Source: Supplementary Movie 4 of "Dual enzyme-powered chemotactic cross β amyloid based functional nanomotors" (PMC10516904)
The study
The authors assemble a short peptide from the core of amyloid-β (Ac-KLVFFAL) into nanotubes, shorten them by probe sonication (lengths about 180-560 nm), and bind enzymes to their surface. They then test how the nanotubes behave in liquid when the enzymes' substrates are present. There are no living cells.

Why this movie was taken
It is one of a series at different urea concentrations (none, 25, 50 and 100 mM), with a further control lacking urease. Here short nanotubes loaded with urease, which converts urea to ammonia and CO2, are in 100 mM urea. It is a single greyscale panel from time-lapse microscopy, apparently transmitted light; the exact mode is not stated for this movie. No fluorescent marker is described. Blue lines are tracks drawn on five of the objects the authors call nanomotors. The paper does not identify the other objects or rings in view. Scale bar 10 µm; 50 frames; no clock is printed and the frame interval is not given.

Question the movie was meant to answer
How do urease-loaded nanotubes behave over time in 100 mM urea, and what paths do the tracked ones follow?

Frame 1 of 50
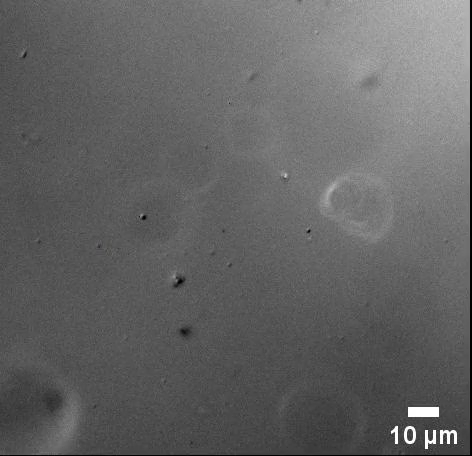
This is a cell-free system: short nanotubes of stacked Ac-KLVFFAL β-sheets, taken from the amyloid-β core, carry urease on their surface and sit in 100 mM urea. Urease hydrolyses urea to ammonia and CO2, which in water become ammonium and bicarbonate and raise the local pH. In other urease-powered particles, uneven product release is thought to set up chemical or ionic gradients that push the particle, although the mechanism is debated. If urease here behaves like the well-studied plant enzyme, with a Km of a few millimolar, 100 mM should nearly saturate it, so the experiment probes motion with fuel plentiful.

At this starting point the particles are sparse and well separated, so neighbours should hinder each other little. Many are compact specks about 1 µm across, and a few reach 3-4 µm. Sonicated tubes are only 180-560 nm long, so diffraction and defocus enlarge the smaller images, while the largest objects are probably clusters. The blurred bodies lie at other depths, and the rings, one over 20 µm wide, remain unidentified.

No tracks are drawn yet, and one frame cannot reveal catalysis or propulsion. Later paths must be weighed against Brownian motion, which jostles any particle this small, and bulk flow, which would carry neighbours along together.

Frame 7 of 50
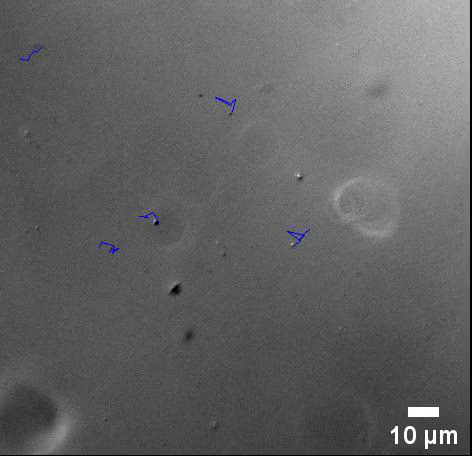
The tracked urease-loaded nanotubes wander in jagged, independent paths. A nanotube of a few hundred nanometres is reoriented by thermal rotation within a fraction of a second, so any push from urea hydrolysis would lose its direction quickly and appear mostly as faster diffusion. The five tracks fit that behaviour: single steps reach several micrometres, with sharp turns and reversals. The tracked object nearest the large ring ends about 7 µm from its start after doubling back, while another runs out and back before turning away. The tracked object that changes from dark to bright is probably moving through focus.

Flow is also contributing. The large ring shifts gradually by about 3-4 µm, too steadily for diffusion of something that size, and several neighbours move the same way. The big cluster moves about 2-3 µm on a different course and changes outline, probably by tumbling. Flow therefore cannot explain every path, but ordinary Brownian motion still could, so propulsion is not yet shown.

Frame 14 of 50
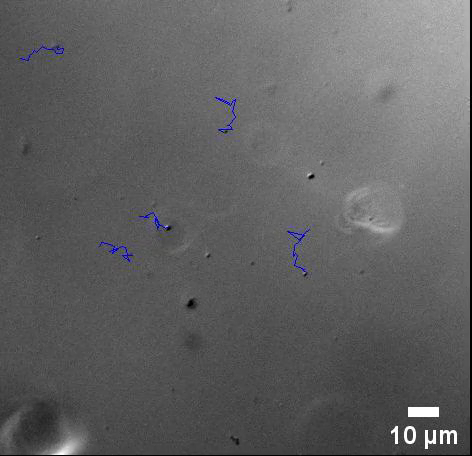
The urease-loaded nanotubes keep taking random steps, but drift now accounts for more of their net movement. Most of the large objects shift toward the same lower right side of the field: the big cluster by about 7 µm, a two-lobed aggregate by about 8 µm, and blurred bodies by about 2-3 µm. The cluster's earlier separate course therefore no longer argues against flow. Thermal motion slows as size increases, so bodies this large moving this far together are probably being carried, with speeds that differ with depth.

The sample also shifts relative to the focal plane: the large ring narrows from about 22 to 19 µm while the dark body below the cluster blurs. Settling, vertical flow or focus drift could do this, and nanotubes will enter and leave view as a result.

The tracked nanotubes advance about 4-10 µm; only the longest-travelled goes clearly farther than the carried cluster. On top of drift they still behave individually: that one heads mainly down the field, one veers the opposite way sideways, and another curls back on itself. This residual wandering is where any boost from urea hydrolysis would lie, but Brownian motion would look similar. Separating them needs drift-corrected displacements compared with the urea-free and urease-free controls.

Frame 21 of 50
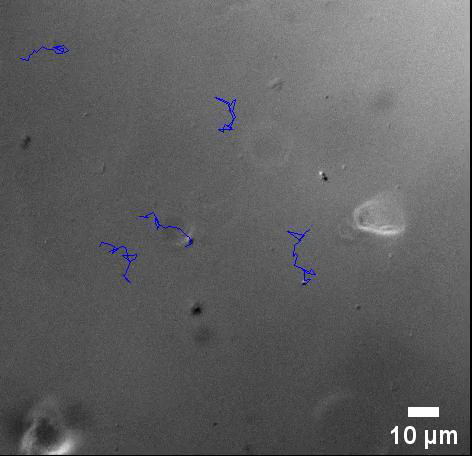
The urease-loaded nanotubes now part ways, with some staying put while others travel, which fits random wandering on an uneven flow. The uppermost-left one circles within a few micrometres. The rightmost makes a sideways excursion and returns, ending only about 4 µm away. The one beside the faint central ring advances about 8 µm in a smoother arc. It may be sliding along that ring or be carried with it, so persistence alone is weak evidence of propulsion.

Two tracks need caution. The lower-left one descends about 7 µm, mostly in one step of about 5 µm at frame 18; it does not extend at frame 20 and then folds back on itself, with no clear particle at its tip, probably because the nanotube is out of focus. The upper central one jumps back roughly 6 µm along its own path around frame 20. A bright particle does sit at the new position, but it could be the same nanotube or a different one linked by mistake.

The shared drift has weakened and become less uniform: the big cluster moves about 2-3 µm, its blurred neighbour moves right but slightly upward, and a dark body at the left edge also rises. One drift correction may therefore not suit every nanotube, and urea-driven motion remains unproven.

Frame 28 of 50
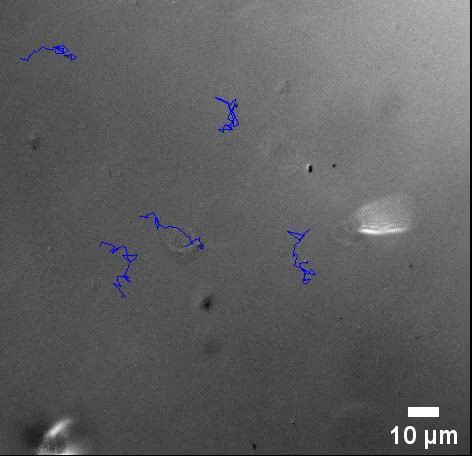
The urease-loaded nanotubes keep turning back over short distances. The rightmost one climbs about 7 µm back beside its earlier path, and the upper central one goes down and returns, its net gain small despite the travel. A particle is visible at the upper central track's tip several times, alternating bright and dark, so at least this reversal looks like real motion. The lower-left track resumes from about frame 22 and descends about 5 µm, so its halt was only temporary, although its nanotube is barely visible. The central one now sits just outside its faint ring, which weakens the sliding idea.

The carried bodies share a rightward drift of about 3-4 µm but split vertically. A compact untracked object instead moves about 5 µm left and upward, so wandering against drift is not limited to the tracked nanotubes. Its urease content is unknown. Rapid thermal reorientation would produce such reversals with or without urea-driven thrust.

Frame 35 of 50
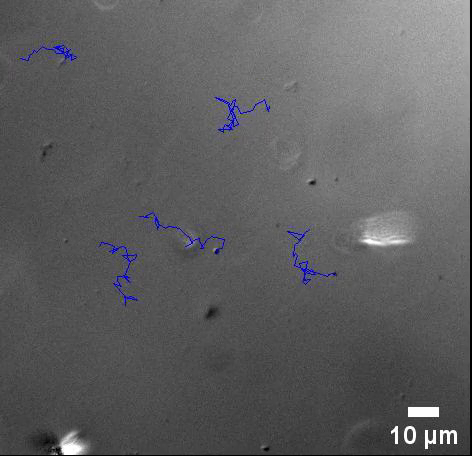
Two urease-loaded nanotubes now outrun the general drift. The upper central one leaves its tangle for a net gain of about 10 µm to the right, and the rightmost one gains about 10 µm, roughly half of it between frames 31 and 33, before slowing. Most large bodies again share a down-and-right drift of about 3-6 µm, so flow explains part of these runs but probably not all.

The extra distance could come from thermal steps, faster flow at their depth or urea-driven thrust. It is not shared by all tracked nanotubes. The lower-left one steps right about 4 µm, then appears to jump back. The central one hooks around and moves clear of its ring, further weakening the sliding idea. The uppermost-left one stays close to its tangle, where it is now visible as a rod about 3 µm long that turns between successive frames. That is several times the length of a sonicated tube, so it is probably a bundle or a tube that escaped shortening.

Untracked objects also qualify the result. A compact body and its smaller neighbour jitter yet descend together about 4-5 µm, and a speck below the large streaked body travels about 10 µm right and down, so a long run alone does not identify propulsion.

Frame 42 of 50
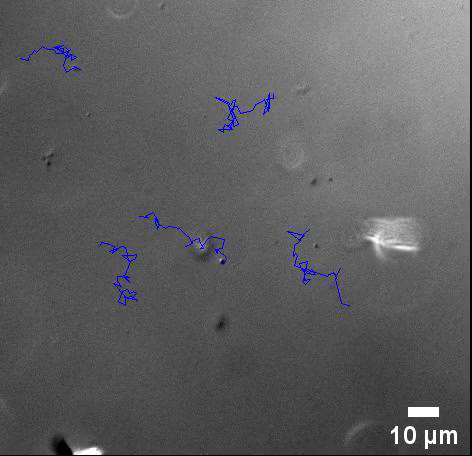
The urease-loaded nanotubes fall back into local wandering, so neither earlier long run persists as directed travel. The upper central one shuttles up and down over about 6 µm, and the lower-left one jitters within a few micrometres. The uppermost-left rod finally leaves its tangle, ending roughly 6 µm away. The central one advances about 4 µm down and right, much like the blurred bodies near it, so its net gain is mostly drift.

The rightmost track's sudden plunge of about 8 µm at frame 41 is doubtful. In frame 40 the original particle is still at the tip, while a second speck lies about 6 µm from the landing point, so the tracker may have switched particles; a real step is not excluded.

The untracked body described earlier as compact now looks elongated. It gains almost no ground but changes orientation repeatedly between frames, and the tracked rod at the upper left does the same. If thermal rotation turns objects 2-3 µm long so quickly, shorter nanotubes should lose heading faster still. That supports the idea that urea-driven thrust, if present, would act mainly as faster diffusion.

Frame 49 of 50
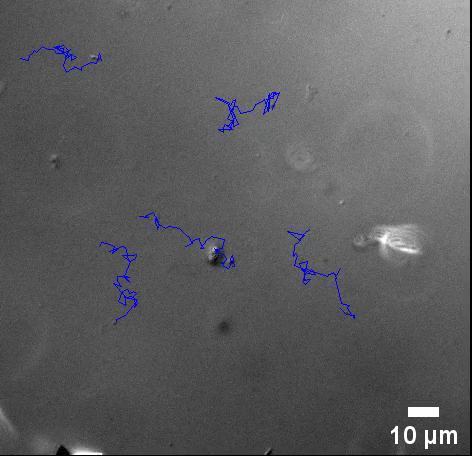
The urease-loaded nanotubes finish with mixed motion, but one now travels partly against the flow. The lower-left one runs about 10 µm down and left, mostly between frames 46 and 48, while large bodies drift about 1-5 µm down and right. A dark particle sits at its tip in frames 47-49, so this run is probably real. Simple drift cannot explain its leftward travel, although thermal steps or locally different flow could.

The uppermost-left rod gains about 7 µm to the right but slightly upward, so it only partly follows the drift. At frames 48-49 its track swings about 2-3 µm while the visible rod, just behind, hardly moves; some of the jitter is therefore tracking error rather than motion. The central nanotube loops to a gain of about 4 µm, no more than the aggregate beside it. The upper central one keeps shuttling in place, and the rightmost one resumes short steps after its doubtful plunge.

The central aggregate sharpens into a granular body about 9 µm wide, so its faint ring was probably a defocused image. The elongated untracked body blurs and fades meanwhile, as expected if bodies at different depths are shifting through the focal plane, by settling, vertical flow or focus drift. The tracks show wandering plus uneven drift; whether urea hydrolysis enhances it depends on the controls.

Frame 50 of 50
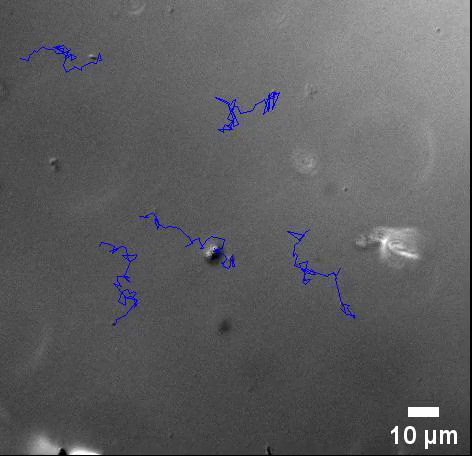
The urease-loaded nanotubes divide in this last single-frame step. The upper central one probably reverses about 6 µm, back up the leg it had just descended, and the rightmost one steps about 3-4 µm up and left. The lower-left particle and the uppermost-left rod move less than about 1 µm. Such a spread of long and short steps is expected from random motion; it gives no sign that urea has run out or urease has stopped.

Nearby untracked bodies behave likewise. The faint ring above the large streaked body drifts about 2 µm down and right, while a speck between them, if it is the same one, moves about 4-5 µm, mostly upward, and turns from bright to dark, probably by crossing focus. A speck near the upper right edge shifts about 3 µm left. Such opposing steps look thermal rather than carried by one flow.

The full paths therefore show wandering nanotubes on uneven drift, without sustained directed travel. Urease-driven thrust could still enhance their diffusion, but that needs drift-corrected statistics, a known frame interval, and the urea-free and urease-free controls.

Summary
Urease bound to short Ac-KLVFFAL nanotubes should split urea into ammonia and CO2. Uneven release of these products could push a nanotube, while thermal motion jostles it and flow carries it. No interval is given, so times are frame numbers. The tracked nanotubes took jagged, largely independent steps throughout, typically 2-3 µm per frame. A shared down-and-right drift was strong by frame 14, became uneven by frames 21-28 and later returned. Bodies also shifted in depth: several rings narrowed or sharpened while dark bodies blurred. Two nanotubes ran about 10 µm around frames 28-35, then fell back into local wandering. One track plunged about 8 µm at frame 41, possibly through a particle switch. The lower-left nanotube ran about 8 µm partly against the drift at frames 46-48. By frame 50, tracked nanotubes lay roughly 16-35 µm from their starts, while the large ring-like body and a dark aggregate had moved about 18-21 µm. Carriage by flow therefore makes up much of the net travel, and the turns and reversals are mostly the nanotubes' own wandering, with some tracking error.

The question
Partly answered. In 100 mM urea, the tracked nanotubes remain mobile to the end and follow irregular paths with frequent reversals, temporary tangles and occasional runs (frames 7-50, clearest in 14, 28, 42 and 50). None shows sustained directed travel. This suits particles whose heading is quickly randomised, with or without urease-driven thrust; in urease-bearing DNA nanorods the boost also appeared as enhanced diffusion rather than straight runs, and depended on how many urease sites were filled (PMC12910145).

The companion movies differ strikingly. Without urease, tracked objects stay within about 2 µm over 50 frames, and without urea the one tracked object stays within about 6 µm. But the background also barely drifts in both, and compact bodies in the urea-free movie step about 0.3-0.5 µm per frame, against about 1.5 µm for a compact untracked body and 2.5 µm for a small untracked speck here. A longer frame interval here, flow, sticking in the controls, or urease on the untracked bodies could all contribute. The movie alone therefore does not show that urea hydrolysis powers the motion. Deciding needs drift-corrected mean squared displacements, known frame intervals, many particles of known size, and the full urea series.

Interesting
1. The large ring at frame 1 narrows and becomes a bright, streaked body by frames 28-50. The faint central ring likewise contracts into a granular aggregate about 9 µm wide, and a third ring shrinks from about 14 to 9 µm, so the rings are most likely defocused aggregates approaching the focal plane by settling, vertical flow or focus drift. Remodelling is less likely. Confidence in the depth shift is fairly high, in the bodies' identity low. Focal stacks, labelled peptide and electron microscopy could test it.

2. The shared drift is uneven and changes strength. Urease itself may pump fluid: surface-bound urease drives convection through product-driven density gradients in other work (PMC5321755). Evaporation, stage drift or settling are at least as plausible, so confidence is low. Inert tracers at several depths, in sealed chambers with and without urea or with a urease inhibitor, would distinguish these.

3. The uppermost-left tracked "nanomotor" is visible as a rod about 2.5-3 µm long that turns between frames, several times longer than a sonicated tube. It is probably a bundle or an unshortened tube, so the tracked set may mix sizes that should diffuse differently. Confidence in the length is moderate, since blur lengthens the image slightly. Sizing each tracked object, or labelling the peptide, would show whether step length follows size, as thermal motion predicts, or urease load.

